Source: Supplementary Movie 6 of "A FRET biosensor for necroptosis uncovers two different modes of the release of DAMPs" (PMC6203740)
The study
The authors build a FRET biosensor, SMART, from a fragment of the protein MLKL placed between ECFP (donor) and YPet (acceptor). They film it in living cells given different death-inducing treatments, and also study how dying cells release nuclear proteins.

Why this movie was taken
It tests the sensor in another cell type, aMoC1, a mouse colonic epithelial line stably expressing SMART. Cells received TBZ (TNF, the SMAC mimetic BV6 and the caspase inhibitor zVAD), used to induce necroptosis, a regulated form of necrosis. Left panel: SMART imaging, the FRET/CFP ratio in pseudocolour (no colour key in the frames). Right panel: the same field in DIC merged with SYTOX (cyan), a dye that stains nuclei once the plasma membrane is permeable. The printed clock runs from 120 to 220 min, presumably after stimulation; the frame interval is not stated. Scale bar 20 µm.

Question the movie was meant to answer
Does the sensor's FRET/CFP ratio change in aMoC1 cells after TBZ, and how does its behaviour relate in time to SYTOX staining and cell appearance?

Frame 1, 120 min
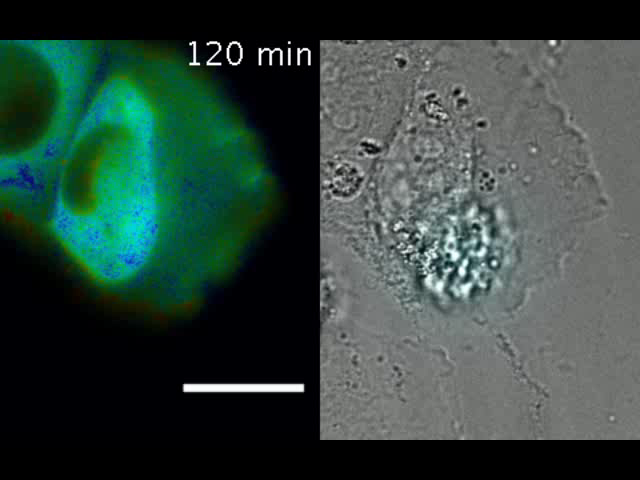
These are mouse colonic epithelial cells pushed toward necroptosis. From other work, TNF engages TNFR1, BV6 removes the cIAPs that favour survival signalling, and zVAD blocks caspase-8, which would otherwise restrain RIPK1 and RIPK3. RIPK3 can then phosphorylate MLKL, which oligomerises, moves to the plasma membrane and permeabilises it. SMART carries an MLKL fragment between donor and acceptor, so a rise in FRET/CFP would presumably report this MLKL-activation step, while SYTOX reports the later loss of the membrane barrier. The movie asks whether, and in what order, the two occur.

At 120 min the central cell looks alive. It keeps a broad, thin lamella with a ruffled margin, and the sensor fills its cytoplasm but is largely excluded from the kidney-shaped nucleus, as in the neighbour. The cytoplasmic ratio is fairly even, a plausible baseline, though without a key its level cannot be called low. Ratios in the dim nucleus and at cell edges are less reliable.

SYTOX already stains a granular, blurred mass over the lower cell body. It does not coincide with the sensor-excluding nucleus, so it is probably a dead cell or debris lying on top. The central cell's own nucleus shows no clear SYTOX staining, suggesting its membrane is still intact.

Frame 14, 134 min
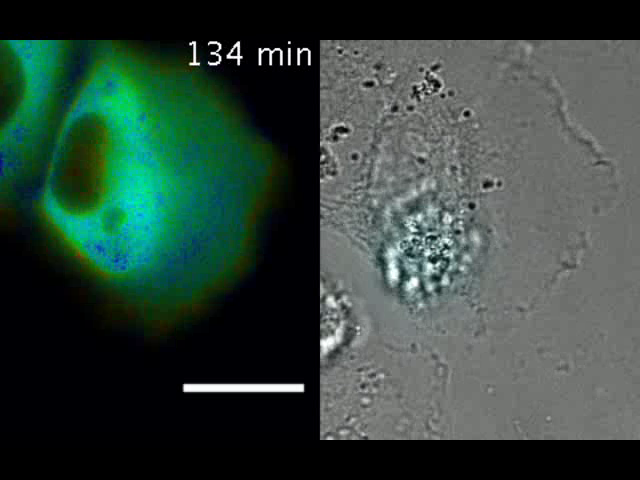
The central cell remains alive and motile, with no clear step in MLKL-dependent signalling. Its cytoplasmic FRET/CFP ratio stays in the same range, with only patchy fluctuations, and its nucleus still excludes SYTOX. TNF signalling may be under way upstream, but the sensor does not show it yet.

The cell does rearrange its cytoplasm. The sharp step between its thick body and thin lamella softens from about 130 min, as sensor signal extends further into the lamella. Over the same time the sensor-excluding outline of the nucleus changes from a kidney of about 50 µm² to an oval of about 80 µm². Its lamella-side edge is soft at first and moves outward, so cytoplasm sliding off one side of the nucleus probably uncovers it; true nuclear rounding or a focus shift could add to this. The sensor-covered area stays constant and the lamellar edge stays irregular and active, which argues against collapse. A small sensor-excluding spot beside the nucleus becomes distinct, probably a vacuole or an indentation.

The SYTOX-positive mass compacts slightly and travels about 6-7 µm toward the nuclear side while the nucleus stays put. This supports a separate dead cell or debris, perhaps carried by the living cell.

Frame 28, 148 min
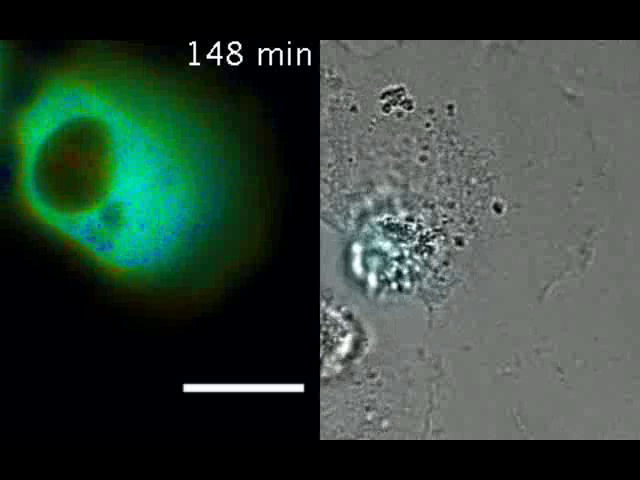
The central cell shifts its body toward its neighbour while keeping its lamella out, and the sensor still shows no MLKL-dependent step. Its cytoplasmic FRET/CFP ratio stays in the same range, with patches that only flicker, and its nucleus still excludes both the sensor and SYTOX. The plasma membrane is therefore probably still a working barrier.

The rear of the cell body advances by about 6 µm on the side facing its neighbour, while the sensor-filled part of the neighbour withdraws from view. Sensor at the lamellar margin becomes smooth and dim by 146-148 min, but DIC still shows the thin edge far ahead of the body at 148 min, and the sensor-covered area falls by less than a tenth. The lamella is therefore probably thinning at its margin, or moving slightly out of focus, rather than collapsing.

The sensor-excluding nuclear outline becomes a fuller oval, growing from about 85 to 120 µm², mostly by 144 min. Further uncovering as cytoplasm is redistributed would do this; relaxed tension or early water entry could also widen it, and the outline alone cannot separate them.

The sensor-excluding spot persists beside the nucleus, and the SYTOX-positive mass stays separate from the nucleus as it compacts.

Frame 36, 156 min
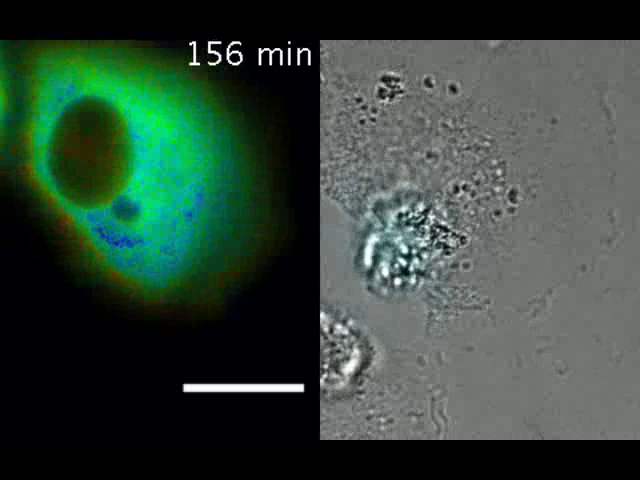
The central cell's cytoplasmic FRET/CFP ratio drifts modestly, without a clear MLKL-dependent step. From about 152 min the cytoplasm above the nucleus, and less so beside it, moves along the scale in the direction of a rising ratio and stays there through 156 min. The change is small. L929 cells kept from necroptosis by the RIPK3 inhibitor GSK'872, filmed with the same sensor, also drift slowly and then partly return, so this drift alone cannot be read as the onset of signalling. Thickness or focus could also contribute. The nucleus still lacks SYTOX.

The drift is not uniform. A patch below the nucleus moves to the opposite end of the scale and becomes more distinct. It roughly overlies dark granules in DIC, so donor-channel autofluorescence may bias it, rather than local signalling.

The nuclear outline becomes a larger, smooth oval, from about 120 to 140 µm², and the sensor-excluding spot sharpens into a round, probably vacuolar, structure. Both fit slight swelling, but also further uncovering, flattening or a focus change. DIC still shows a faint, shifting thin edge far beyond the granular body, so the cell keeps its lamella.

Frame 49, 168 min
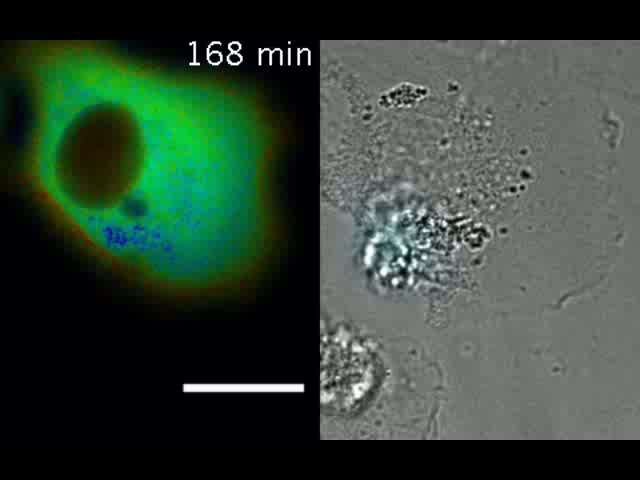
The central cell holds the modest shift in cytoplasmic FRET/CFP and perhaps moves slightly further the same way at 168 min, most clearly above and beside the nucleus. That latest change is little larger than the flicker, so slowly building MLKL-dependent signalling is possible but not shown, and no abrupt activation is visible. The nucleus still lacks SYTOX, so the membrane probably remains a working barrier.

The cell is still remodelling like a living one. Sensor-filled cytoplasm advances about 5 µm into the lamella, and DIC shows the thin edge beyond it persisting and refolding. The nucleus shifts and tilts with little lasting enlargement, and the neighbouring vacuole-like spot does not expand. This argues against progressive swelling; cytoplasmic redistribution fits better.

The opposite-ratio patch below the nucleus rearranges near the dark DIC granules, which also reorganise. That supports an organelle-linked optical bias, such as autofluorescence, though not conclusively. The SYTOX-positive mass remains separate from the nucleus.

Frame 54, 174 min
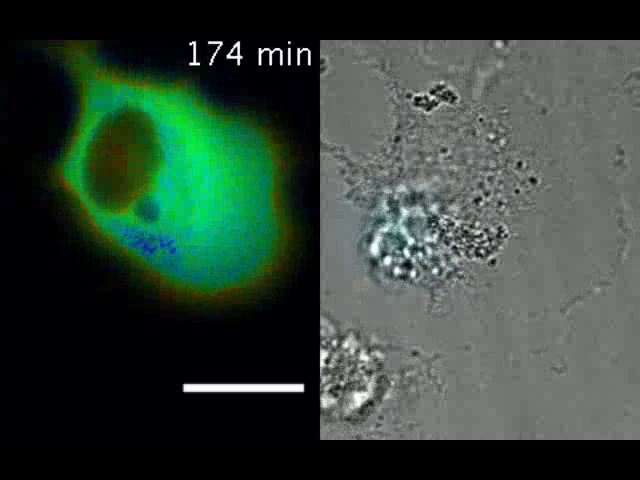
The central cell now pulls in its rear, on the side where it joined its neighbour, and moves toward its lamella. From about 170 to 174 min the sensor-filled connection narrows to a stalk, and DIC shows a smooth gap widening beside it. The nucleus shifts about 3-4 µm the same way and elongates slightly, while the thin lamellar edge persists ahead. Actomyosin contraction or loss of rear adhesion probably drives this. It fits ordinary polarised migration, though early detachment under stress could look similar. Coordinated movement argues against a cell already swelling passively.

The cytoplasmic FRET/CFP ratio does not climb further, so the extra drift I suggested at 168 min was probably flicker. MLKL-dependent signalling still shows no abrupt step. The nuclear area brightens slightly, probably from cytoplasm above or below it as the body thickens, although slight sensor entry is possible. SYTOX remains confined to the separate mass, so the plasma membrane probably still holds.

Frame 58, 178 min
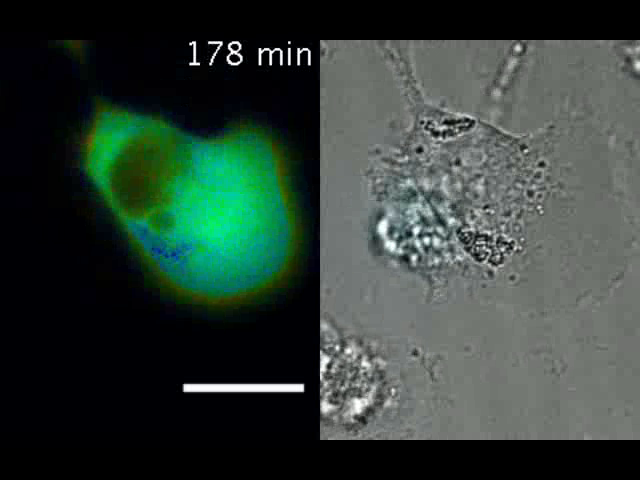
The central cell now contracts sharply. Its neighbour-facing rear pulls in by about 4-5 µm, fastest after 176 min, while the front of the sensor-filled body advances only about 2 µm. The broad connection becomes a fine tether, and the margin curves inward between remaining attachments, with a taut edge in DIC. Actomyosin tension acting as adhesions release would produce this shape. My earlier migration reading therefore looks weaker, and partial rounding or detachment more likely; whether necroptotic signalling drives it is unclear.

The nucleus moves 4-5 µm with the rear. Its visible outline shrinks by about a third as cytoplasm crowds over one side and the nuclear area brightens. The cell's projected area falls by a fifth in 4 min, but the bright body does not brighten in step. Contraction of the outline is therefore clear, while thickening of the body is only inferred; the shrinking nuclear outline gives no support for nuclear swelling.

The cytoplasmic FRET/CFP ratio does not step further the same way; centrally it slips partly back. The drift from about 152 min may therefore partly reflect thickness or focus rather than MLKL-dependent signalling. SYTOX still spares the nucleus, so the membrane probably holds during this contraction.

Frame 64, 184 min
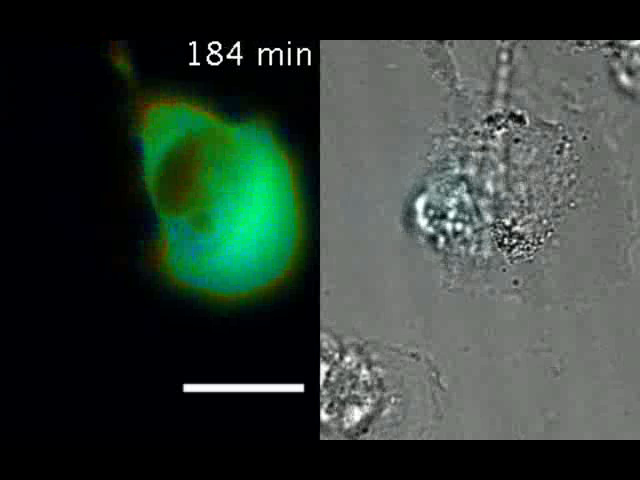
The central cell keeps pulling in its rear and becomes more compact, but the sensor still shows no clear MLKL-dependent step. Its rear retracts about 9 µm, mostly after 180 min, while the opposite side of the sensor-filled body barely moves. The nucleus travels with the rear and looks narrower as cytoplasm crowds across it. By 184 min the inward-curved margin has relaxed and its side attachment is shorter, as if one anchor had slipped, though a thin tether persists. DIC still shows a faint lamellar edge ahead of the body, so the cell has not let go everywhere. Retraction of the rear without a matching advance of the front favours partial rounding over directed migration.

The bulk cytoplasmic FRET/CFP ratio stays within its recent range. The opposite-ratio patch fades as the dark granules loosen, consistent with a granule-linked bias, though thickening cytoplasm could also dilute it.

SYTOX still spares the nucleus, so membrane failure is not evident. The SYTOX-positive mass sits largely beside the sensor-filled body and moves about 5 µm with it, probably dead material stuck to the cell.

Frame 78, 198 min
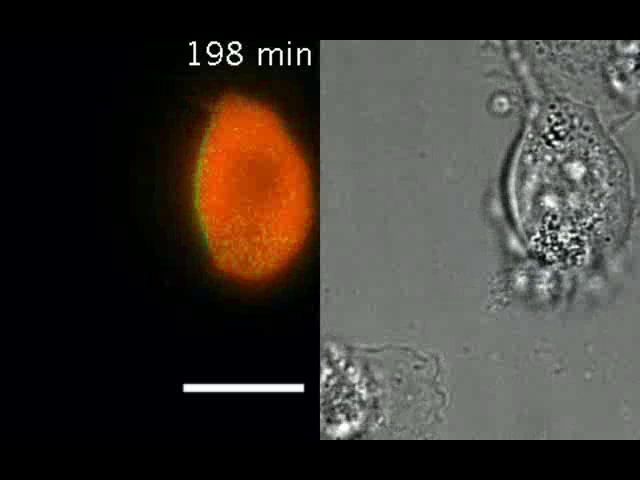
The central cell now makes the abrupt sensor response missing until now, while its nucleus still shows no SYTOX. The cytoplasmic FRET/CFP ratio begins shifting at about 188-190 min, then sweeps most of the visible scale between 192 and 198 min. SMART's ratio is known to rise during necroptosis, including in aMoC1 cells, and that rise needs RIPK3 and MLKL in other cells tested (PMC6551708). A large rise is therefore the natural reading here, as expected if RIPK3-activated MLKL is engaging the sensor. It spreads almost evenly through the cell, with only one rim and the granular end lagging.

The body continues to contract as the ratio climbs: its projected area falls by about a fifth while it brightens, its rear tether shortens, the thin lamella is lost, and DIC shows a smooth, high-relief margin, probably a thicker, rounder cell. Rounding began first, so thickness alone poorly explains the late jump, though ionic or pH effects on the fluorophores remain possible. The nucleus stands out less, through overlying cytoplasm or sensor entry.

The old SYTOX-positive mass breaks up beside the cell and loses detectable stain by 192 min, perhaps by defocus or dispersal.

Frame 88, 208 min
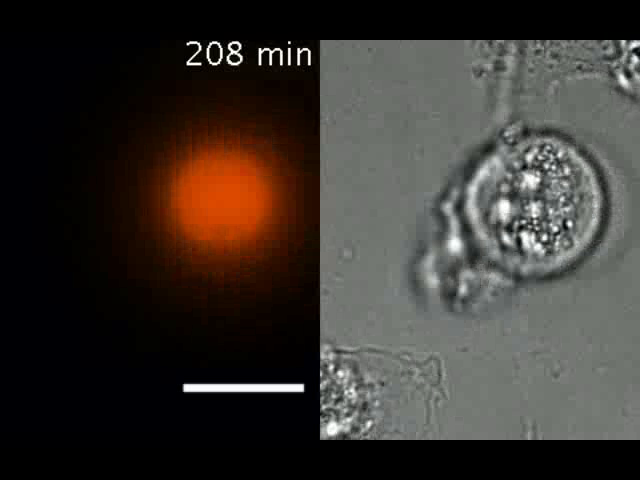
The central cell now balloons, after the sensor response has run to the end of its displayed range. The last lagging rim and granular region reach the high-response colour by about 200 min, and the cell then looks uniform. That uniformity is probably the top of the colour scale, which the MEF movie of the same study also reaches, so the ratio could still be rising unseen and a true plateau is not established. Shape change accelerates later: from 202-204 min a smooth, clear bulge spreads around the granular core, and by 206-208 min the cell is nearly spherical, about 23-25 µm across. Sensor appears to fill the clear zone at 206 min, so this is probably organelle-poor cytosol beneath a lifted membrane. Ion and water entry through MLKL-damaged membrane, with loss of cortical anchoring, would explain it; simple rounding contributes, since volume is not measured.

The nucleus still shows no SYTOX, so ballooning precedes detectable dye entry. The pointed apex of the cell rounds off, and between 206 and 208 min the cell shifts about 6 µm with debris attached. A beaded, sensor-free strand that meets this apex swings with it, so the cell seems to lose its grip on the substrate while that link still holds. The blurred, shrunken sensor disc at 208 min probably reflects lifting out of focus; sensor leakage cannot be excluded.

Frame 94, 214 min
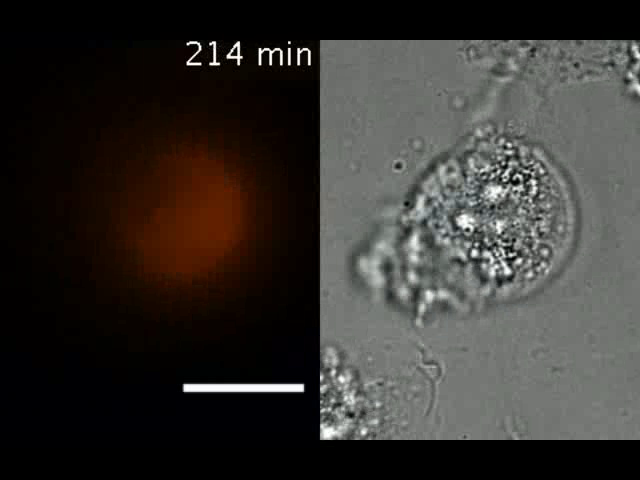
The central cell's plasma membrane now probably ruptures. From 208 to 212 min it holds as a tense, high-relief sphere while SMART dims only slightly. At 214 min the sensor's peak brightness is about half its 212 min value, the bright margin flattens in DIC, and the cell spreads to about 29 µm across. Cytosol escaping through a large breach would explain this: soluble sensor leaves, and the refractive step at the membrane weakens. The granules spread into the formerly clear zone and small vesicles appear around the cell, as if its inner organisation is coming apart. Defocus could add to the dimming, but the DIC changes argue against it acting alone.

The remaining sensor keeps its high-response colour, so SMART is being lost rather than reset; with the scale probably at its limit, smaller ratio changes would not show. A very faint SYTOX-like tint over the granular body may be the first dye entry, though nuclear staining is not yet convincing. This sudden loss suggests the blurred disc at 208 min was mainly lifting and defocus, with most sensor still retained.

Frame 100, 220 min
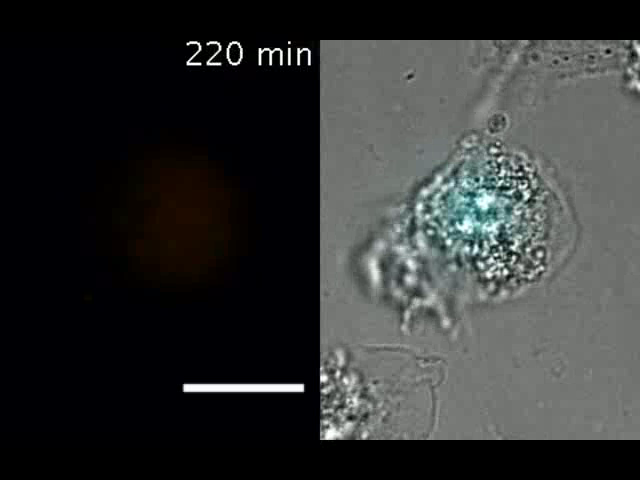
The central cell has lost its membrane barrier: SYTOX now reaches its DNA, confirming the rupture inferred at 214 min. Staining becomes clear at 216 min and rises about 2.5-fold by 220 min, in a diffuse zone about 11-12 µm across within the granular body that is probably the nucleus. The faint tint at 214 min was therefore probably genuine early entry.

Most remaining SMART disappears between 214 and 216 min, then a dim residue persists. Soluble sensor probably drains quickly through a large breach, while SYTOX brightens gradually as it binds DNA. The residue is too faint for a reliable ratio, but shows no clear reset. The granular core compacts slightly inside a slack, thin membrane, as expected once turgor is gone.

In this cell the order is sensor rise (188-198 min), ballooning (from 202 min), then sensor loss and SYTOX entry (about 214-216 min). The sensor's rise thus starts about 25 minutes before lysis, which supports MLKL-related signalling upstream of rupture, but one cell without an MLKL-deficient control cannot prove it. A SYTOX-negative neighbour meanwhile keeps a thin, shifting lamella-like edge.

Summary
TNF with BV6 and zVAD is known to free RIPK1 and RIPK3 from caspase-8 control, so that RIPK3 phosphorylates MLKL and MLKL breaches the plasma membrane. SMART, built from an MLKL fragment, should report this signalling; SYTOX reports membrane failure. From 120 to about 170 min the central cell stays spread and remodels its cytoplasm and lamella, with SYTOX-negative DNA and only a modest ratio drift from 152 min, of a kind also seen in RIPK3-inhibited L929 cells. At 170-186 min it retracts its rear and partly rounds, probably through contraction and loss of adhesion. The FRET/CFP ratio then shifts cell-wide from about 188 min, sweeps most of the visible scale at 192-198 min and reaches what is probably the scale's limit near 200 min. From 202 min the cell balloons, probably as ions and water enter, and becomes nearly spherical by 208 min. It ruptures at about 212-214 min: about half the sensor's brightness is gone at 214 min and nearly all by 216 min, the margin flattens, and SYTOX clearly stains a probable nucleus from 216 to 220 min.

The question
Yes, in this cell. The FRET/CFP ratio changes strongly after TBZ, as the 178 and 198 min frames show. The frames carry no key, but published work reports a rise in necroptotic aMoC1 cells (PMC6551708). The change begins after rounding has started, precedes ballooning, and leads clear SYTOX entry by about 26-28 min from onset, or 16 min from when the display reaches its limit. At 198 min the response is large while the nucleus remains SYTOX-negative; by 220 min SYTOX is present and most sensor is gone. The MEF movie shows the same order, with a longer gap of about 35 min from scale limit to SYTOX. The earlier SYTOX-positive mass was probably separate dead material. The movie answers the timing clearly for one cell, but only partly for aMoC1 cells generally, and does not itself show MLKL dependence. In other cells, removing RIPK3 or MLKL abolishes the rise (PMC6551708, PMC9722793); the same controls in aMoC1 cells would settle it here.

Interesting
1. The cell retracts and partly rounds (170-186 min) before the abrupt sensor response, whereas the L929 and MEF cells in the companion movies are still attached and elongated when their ratio reaches the scale limit. Contraction could be an upstream response to TNF signalling, or ordinary detachment under stress. The order is fairly certain here, the cause is not. Imaging myosin and focal-adhesion reporters with SMART, with ROCK or RIPK1 inhibition, would test it.

2. The cell keeps most of its sensor and excludes SYTOX for over ten minutes after the ratio reaches the display limit. SMART's rise is thought to track MLKL reaching the plasma membrane, so the delay may lie after that step: MLKL may need to accumulate, or repair may delay lysis. Knockdown of the ESCRT-III component CHMP4B worsens TNF-induced necroptosis (PMC6551708). I am confident of the delay, unsure of the mechanism. Labelled MLKL, a CHMP4B reporter and ESCRT-III depletion could distinguish these.

3. A granular cell nearby stays SYTOX-negative and keeps a thin lamella at 198-220 min, with no detectable sensor. It may resist TBZ, respond later, or simply lie outside good focus; certainty is low. Longer wide-field imaging followed by RIPK3, MLKL and sensor staining of the same cells would tell.

